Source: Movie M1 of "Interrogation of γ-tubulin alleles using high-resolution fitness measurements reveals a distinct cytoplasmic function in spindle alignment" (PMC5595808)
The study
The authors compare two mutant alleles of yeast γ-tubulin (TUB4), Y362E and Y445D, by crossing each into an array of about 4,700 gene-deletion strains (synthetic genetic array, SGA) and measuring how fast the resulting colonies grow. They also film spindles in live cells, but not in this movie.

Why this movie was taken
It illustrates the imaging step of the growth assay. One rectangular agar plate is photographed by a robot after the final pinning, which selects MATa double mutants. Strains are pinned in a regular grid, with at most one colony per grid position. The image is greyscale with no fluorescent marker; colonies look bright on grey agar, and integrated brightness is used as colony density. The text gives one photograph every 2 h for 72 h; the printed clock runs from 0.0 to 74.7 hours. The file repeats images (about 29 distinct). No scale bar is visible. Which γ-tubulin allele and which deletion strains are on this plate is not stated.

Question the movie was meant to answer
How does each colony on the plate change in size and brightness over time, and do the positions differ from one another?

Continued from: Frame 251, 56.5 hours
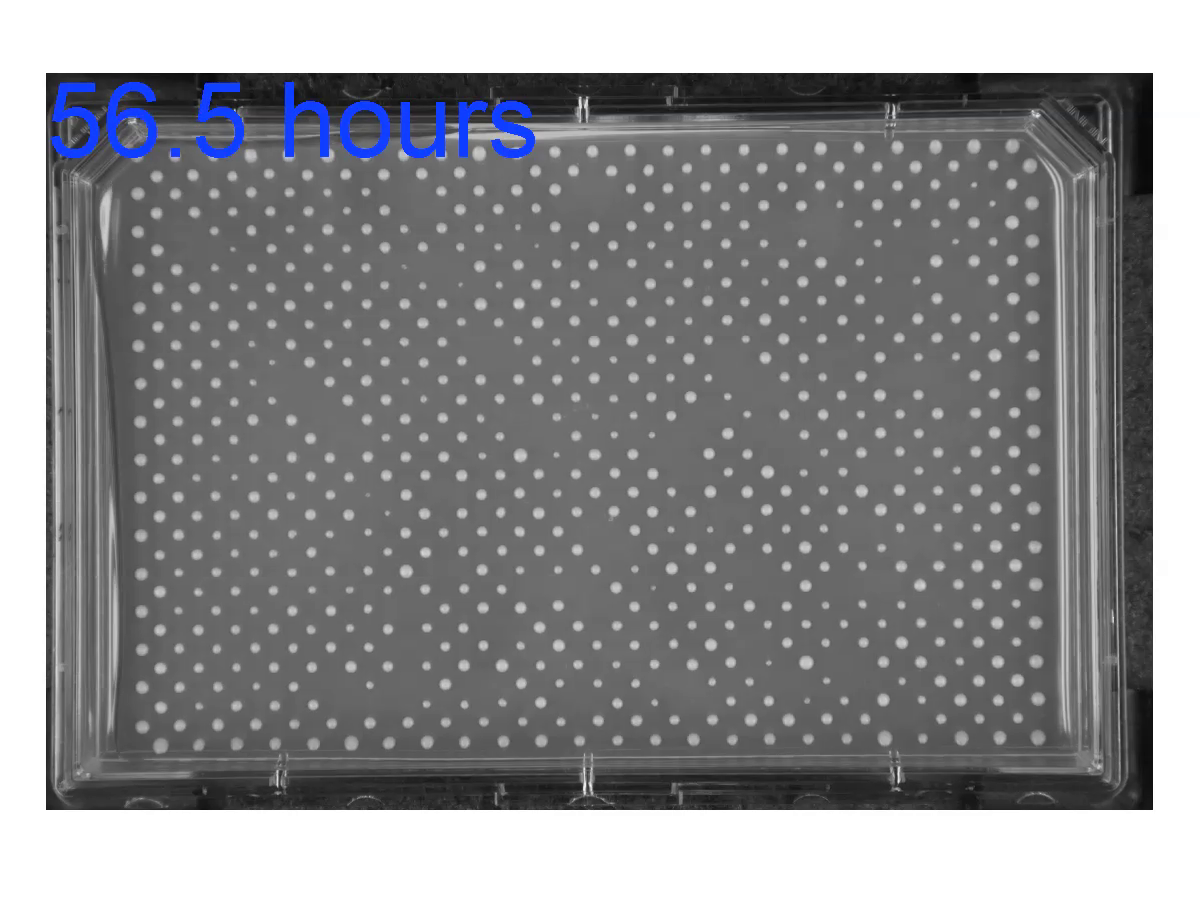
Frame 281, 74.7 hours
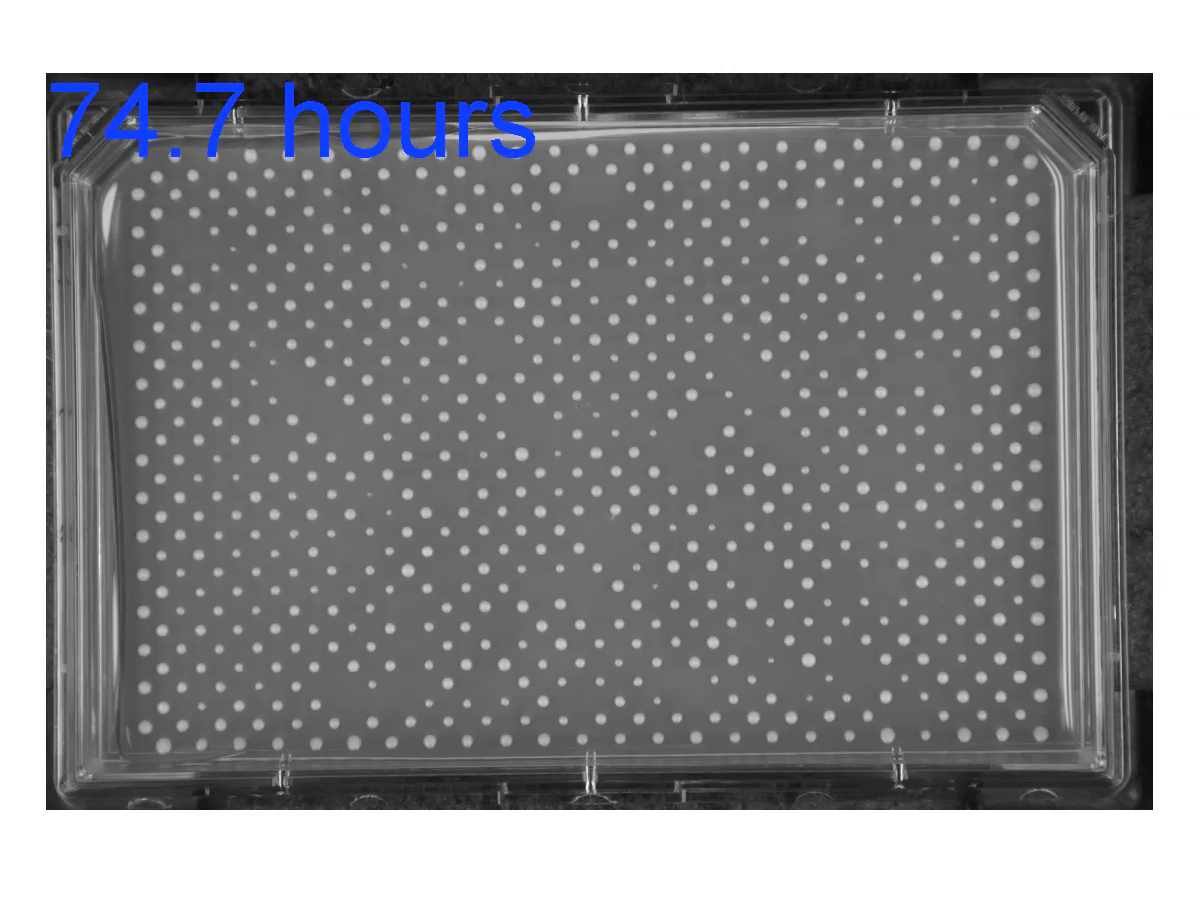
The yeast colonies remain on their plateau to the end: over these 18 hours their typical brightness and width changed by less than 1%, the specks do not surge, and no empty position fills. Most cells are probably resting on exhausted medium, living on stored carbohydrate and lipid. Death among them would be hard to detect, since dead cells can still scatter light.

The positions therefore end up clearly different, with about a tenth of them empty, but final size combines starting cell number, division rate, cell survival and room to feed. Position matters: outermost colonies end roughly a third brighter than most interior ones that started with similar brightness, as expected where fewer neighbours compete [PMC9560512]. None of the outermost positions scored is empty and their sizes vary less, so they may instead, or also, carry a uniform control strain. The persistent specks remain the best candidates for real growth defects. Blaming the γ-tubulin allele would require the same deletions crossed to wild-type TUB4, with replicates, because a deletion can slow growth by itself.

The agar has pulled further from the side wall and along the adjoining long wall, yet the colonies beside the side wall still match those elsewhere, so drying has not visibly reshaped the ranking.

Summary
Each colony is a haploid yeast population whose growth depends on successful mitosis. γ-Tubulin nucleates spindle and cytoplasmic microtubules at the spindle pole bodies, so a deletion that worsens a mutant γ-tubulin should delay division or kill cells, leaving a small colony or none. At 0.0 h the cells sit in tiny patches of unequal strength. They brighten within the first two hours, fastest between about 2 and 6 h, so any lag is short, and by 8.4 h nearly every position that will hold a colony shows one. Growth then slows steadily: about 60% more brightness from 10.5 to 18.9 h, 20% more by 27.3 h and 8% more by 35.7 h. From about 44 h to 74.7 h colonies stay on a plateau, probably because cells had used up nutrients and mostly rested. Specks and empty positions persist throughout. Spindles, cell division and death cannot be seen here; the movie shows only their combined effect on visible biomass.

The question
Most colonies grow from faint points into broader, brighter, rounded discs, starting within two hours, completing nearly nine-tenths of their brightness gain by 27.3 h, then levelling off. Positions clearly differ: of 737 that could be scored, 664 form colonies of very different size and 73 stay empty. The movie answers both parts clearly at this descriptive level; 0.0, 10.5 and 27.3 h show the rise, 44.1 and 74.7 h the plateau. It only partly shows why positions differ, because inocula were unequal at 0.0 h, final size partly follows starting brightness, and brightness undercounts cells once a colony is thick. It cannot assign a difference to the γ-tubulin allele, since genotypes are unstated and no wild-type TUB4 plate is shown.

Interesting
1. Small colonies level off along with large ones, leaving specks tiny at 44.1 and 74.7 h, even beside the interior gap. Crowding explains this poorly, since interior colonies next to an empty position end only about 5% larger. Colonies that end small also grew more slowly than others did at the same brightness, though mostly at later hours. Lasting growth defects or a late start on a depleting plate could both contribute. Restreaking specks and large colonies at equal cell number on fresh agar, with viability counts, would separate these.

2. The outermost colonies end roughly a third brighter than most interior ones of similar starting brightness, and keep gaining slightly after 35.7 h. Fewer competitors probably leave them more nutrients, as in other arrays [PMC9560512]. But none of the outermost positions scored is empty and their sizes vary little, so a uniform control strain along the border is also possible. Pinning one strain everywhere, then shuffling positions, would test it.

3. Many interior patches barely visible at 0.0 h become distinct colonies by 8.4 h and close part of the gap, mostly before 18.9 h. Yet the faintest tenth end at only about 60% of the typical final brightness. They clearly held viable cells, so a small inoculum delays a colony, but whether it also lowers the final size or marks a slow strain is unclear. In a study of yeast colonies, the initial spread of cells affected final size more than their number did [PMC11058853]. Repinning from measured, equal suspensions and comparing early growth rates would tell.

